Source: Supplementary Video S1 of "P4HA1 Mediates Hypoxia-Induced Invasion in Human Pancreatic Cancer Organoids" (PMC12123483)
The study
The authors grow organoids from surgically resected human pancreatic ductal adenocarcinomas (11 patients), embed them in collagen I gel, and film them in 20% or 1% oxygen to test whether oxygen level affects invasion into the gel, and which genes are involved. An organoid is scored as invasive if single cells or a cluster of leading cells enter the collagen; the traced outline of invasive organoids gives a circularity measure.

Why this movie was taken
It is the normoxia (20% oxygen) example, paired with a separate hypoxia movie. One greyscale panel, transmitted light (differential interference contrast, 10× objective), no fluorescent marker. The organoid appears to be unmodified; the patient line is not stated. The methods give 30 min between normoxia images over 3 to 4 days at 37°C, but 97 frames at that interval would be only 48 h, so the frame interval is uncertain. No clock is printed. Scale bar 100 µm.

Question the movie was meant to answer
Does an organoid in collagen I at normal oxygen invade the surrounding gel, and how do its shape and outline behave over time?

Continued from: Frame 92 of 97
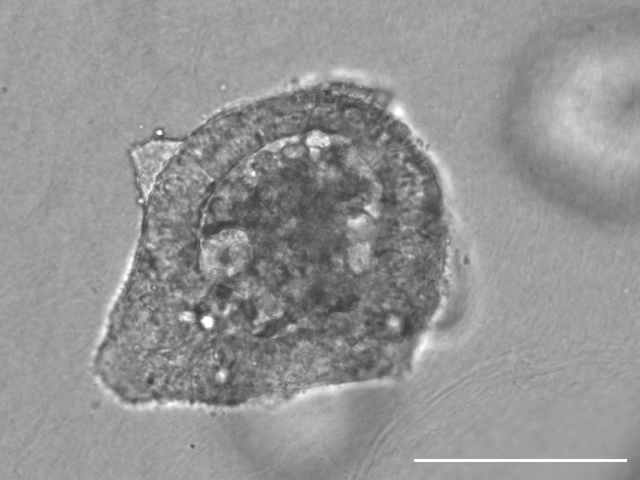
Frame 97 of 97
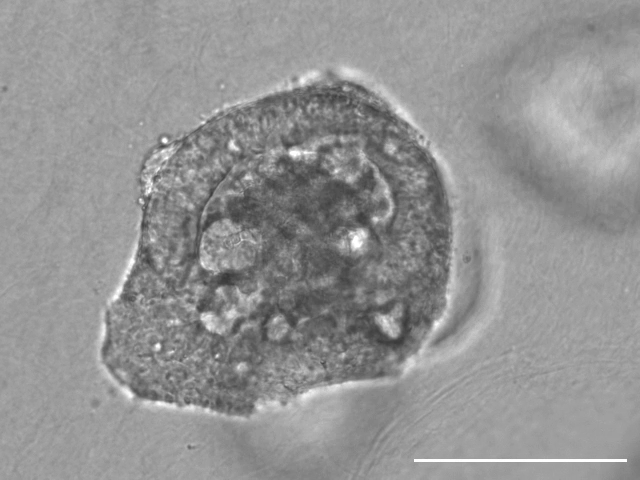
The carcinoma cells end the movie still cycling their protrusions, with the sheet intact. The blunt lower lobe I read as a lasting replacement of small grips was only a phase: it sharpens to one spike, then squares off within a frame, finishing about 3–5 µm back. The shoulder's thin sheet shrinks and crumples over several frames, probably as its adhesions release, while the top alternates between peak and low lobe. On the lower far side the blurred crescent grows, briefly triangular, then a broad arc reaching some 15–20 µm beyond the sharp wall; it is probably a wide protrusion lying above or below focus. No cell detaches or leads a strand. At 20% oxygen this organoid therefore becomes irregular and advances collectively at one corner, which still stands over 25 µm beyond the inflated cyst, but invasion by single cells or a distinct strand is not shown.

Inside, the far luminal border sharpens into a smooth curve, consistent with continued partial reopening. The rounded group beside it shows foam-like partitions, and a second cluster gathers below, favouring vacuoles or swollen dying cells. Within the lower far wall, a faint body enlarges to over 10 µm, then becomes angular rather than splitting, so division is unsupported.

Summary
Pancreatic carcinoma cells form a closed epithelial cyst whose shape probably reflects luminal pressure, wall tension and attachment to collagen. Times assume 30 min per frame and would be 1.5 to 2 times longer if filming lasted 3 to 4 days. From frames 1 to 12 (0 to 5.5 h) the cyst widens from about 120 to 145 µm as its wall thins, consistent with fluid secretion, yet the surrounding collagen is not pushed outward. It plateaus to frame 17 (8 h), then the wall thickens, the lumen narrows and the collagen begins to creep inward through frame 28 (13.5 h), most beside a beak. Around frames 28 to 31 (13.5 to 15 h) the lumen collapses onto its shed, probably dead cells, dragging the gel inward by 1 to 5 µm. Fluid loss with recoil or contraction of an attached wall is the likeliest cause; no rupture is visible. By frame 42 (20.5 h) a blunt beak has re-formed, and the organoid enlarges steadily to the end, its outlined area rising about 40% from its minimum to roughly 15% above the inflated peak. From frames 54 to 97 (26.5 to 48 h) cells extend and withdraw lobes, sheets and spikes at several corners, while a lumen partly reopens inside a thicker wall.

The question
The movie answers this partly. At 20% oxygen the organoid changes from a smooth, nearly round cyst to an angular, lobed body: the circularity of a rough traced outline falls from about 0.98 (frames 1 to 12) to 0.86 (frames 74 to 86), then reads 0.88 to 0.90 at the end, when focus has shifted and thin spikes are clipped. Fine protrusions often retract, but the lower corner advances as a broad, cell-filled front from frame 34 until about frame 92, reaching about 30 µm beyond the inflated cyst's wall, measured relative to the gel. No single cell detaches and no strand advances. This front might count as a leading cluster under the authors' scoring; I would call it collective advance and tentative invasion. The paired hypoxia organoid, by contrast, sends out several long pointed extensions, but one organoid per condition cannot show an oxygen effect; that needs replicates.

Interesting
First, most basal protrusions follow the collapse (frames 28 to 42, then 54 to 97). In other pancreatic organoids, leaky junctions collapse the lumen and convert about half of spherical organoids to a branching form (PMC12807866), so pressure loss might free these cells to change shape. The order is clear but causation is uncertain, since a beak appeared earlier. Puncturing inflated cysts, or blocking secretion with a CFTR inhibitor, would test it.

Second, the collagen moves inward strongly only around the collapse and hardly at all (about half a micrometre, near the detection limit) during the later advance. Mouse pancreatic cancer organoids in collagen also alternate between extension with negligible gel deformation and a contractile phase (PMC9445099). Here the cells may clear or compact matrix locally. Beads in the gel, with a matrix-protease inhibitor or a Rho-kinase inhibitor, would separate digestion from pulling.

Third, the wall goes from about 8 to 10 µm when inflated to 20 to 25 µm around the reopened lumen, with radial striations (frames 86 to 92), and foam-like bodies gather beside the luminal border (frames 77 to 97). Cells may become columnar, divide or stack; the bodies could be vacuoles, mucin or swollen dying cells. Confidence is moderate for thickening and low for the bodies, because focus shifts late. Membrane, nuclear, caspase and mucin labels with 3D imaging would decide.

